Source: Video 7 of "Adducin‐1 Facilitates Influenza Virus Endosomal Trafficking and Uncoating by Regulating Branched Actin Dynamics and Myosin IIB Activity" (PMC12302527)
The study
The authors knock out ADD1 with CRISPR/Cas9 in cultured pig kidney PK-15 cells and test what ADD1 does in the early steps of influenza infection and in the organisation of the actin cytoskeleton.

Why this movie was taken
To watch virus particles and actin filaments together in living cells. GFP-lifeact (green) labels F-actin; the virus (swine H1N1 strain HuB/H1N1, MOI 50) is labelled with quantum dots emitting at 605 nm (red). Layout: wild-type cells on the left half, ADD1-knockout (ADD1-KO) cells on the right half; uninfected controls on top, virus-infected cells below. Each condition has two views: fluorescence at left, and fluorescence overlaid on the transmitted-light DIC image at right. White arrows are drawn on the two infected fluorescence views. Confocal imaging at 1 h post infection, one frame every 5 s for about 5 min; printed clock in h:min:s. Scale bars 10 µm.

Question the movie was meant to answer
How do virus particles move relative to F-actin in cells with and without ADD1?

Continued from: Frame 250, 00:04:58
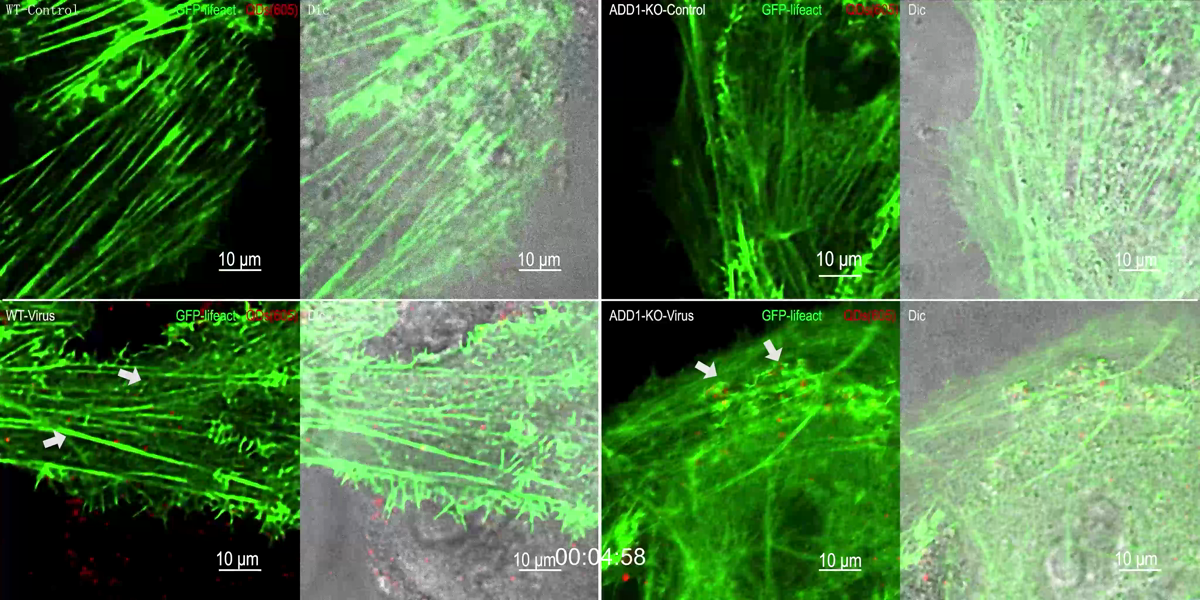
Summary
Influenza binds surface sialic acids, enters by endocytosis or macropinocytosis, and must pass the actin cortex before microtubule motors carry it inward. ADD1 caps filaments and joins cortical actin to spectrin. One hour into infection, the knockout cell's particles lie among clumped and curled actin and stay there from 00:00:00 to 00:04:58. The wild-type cell's sparser particles lie among long stress fibres. Most are also still, but a few make slow steps. One slides off the thick fibre by 00:01:12 and returns to it at about 00:04:46. One near the upper arrow steps about 3 µm between 00:00:34 and 00:00:58, then about 4 µm more by 00:02:22. One at the lower arrow, still for over three minutes, breaks away by about 2 µm between 00:03:16 and 00:03:34.

Thick stress fibres persist in every cell, but the rest of the image changes gradually. The uninfected wild-type cell's dense patch loosens, and the infected knockout's rounded patch opens and thins. In the uninfected knockout, the thin margin loses about 70% of its lifeact signal while its dark, probably nuclear region more than doubles in area. Diffuse signal rises in both infected cells, and the wild-type edge spikes thin. A rising focal plane could cause much of this, so actin turnover is not established.

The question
The movie answers partly, and in favour of a difference. Of 16 bright knockout particles followed for five minutes, 15 end within 1.2 µm of their start and one creeps 1.7 µm. In the wild-type cell about five particles move 2 to 8 µm, at roughly 0.1 µm per second during their steps, while about ten stay. Virus can thus leave actin in the wild-type cell and does not visibly do so in the knockout. The steps are too slow for sustained dynein runs, although faster bursts could fall between 5 s exposures. The upper arrow's own 8 µm shift is a change of marked particle. The DIC overlays are stills and cannot show movement, and the 2 s intervals within one exposure test nothing. One cell per condition cannot establish an ADD1 effect.

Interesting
1. Wild-type virus alternates long holds with short releases, including one particle that leaves and regains the thick fibre (00:00:00 to 00:04:58). This suggests reversible tethering to actin, perhaps through myosin on a vesicle. Fairly sure of the movement, unsure of the cause. Test by faster imaging in three dimensions, with myosin inhibitors and an endosome marker.

2. Knockout particles stay put whether in the clumps or clear of them, and while the rounded patch thins. Something besides dense actin, such as sialic acid bonds or docked vesicles, may hold them. Moderately sure, because focal drift could mimic the thinning and fine cortex is invisible. Test with z-stacks, sialidase treatment and a pH-sensitive virus label.

3. Particles persist over the wild-type cell's neighbour, which has little or no lifeact signal. Strong lifeact labelling is therefore probably unnecessary for confinement there. Fairly sure for the group near its edge, but whether they are internalised is unknown. Test by tracking virus in unlabelled cells with a surface-quenching assay.

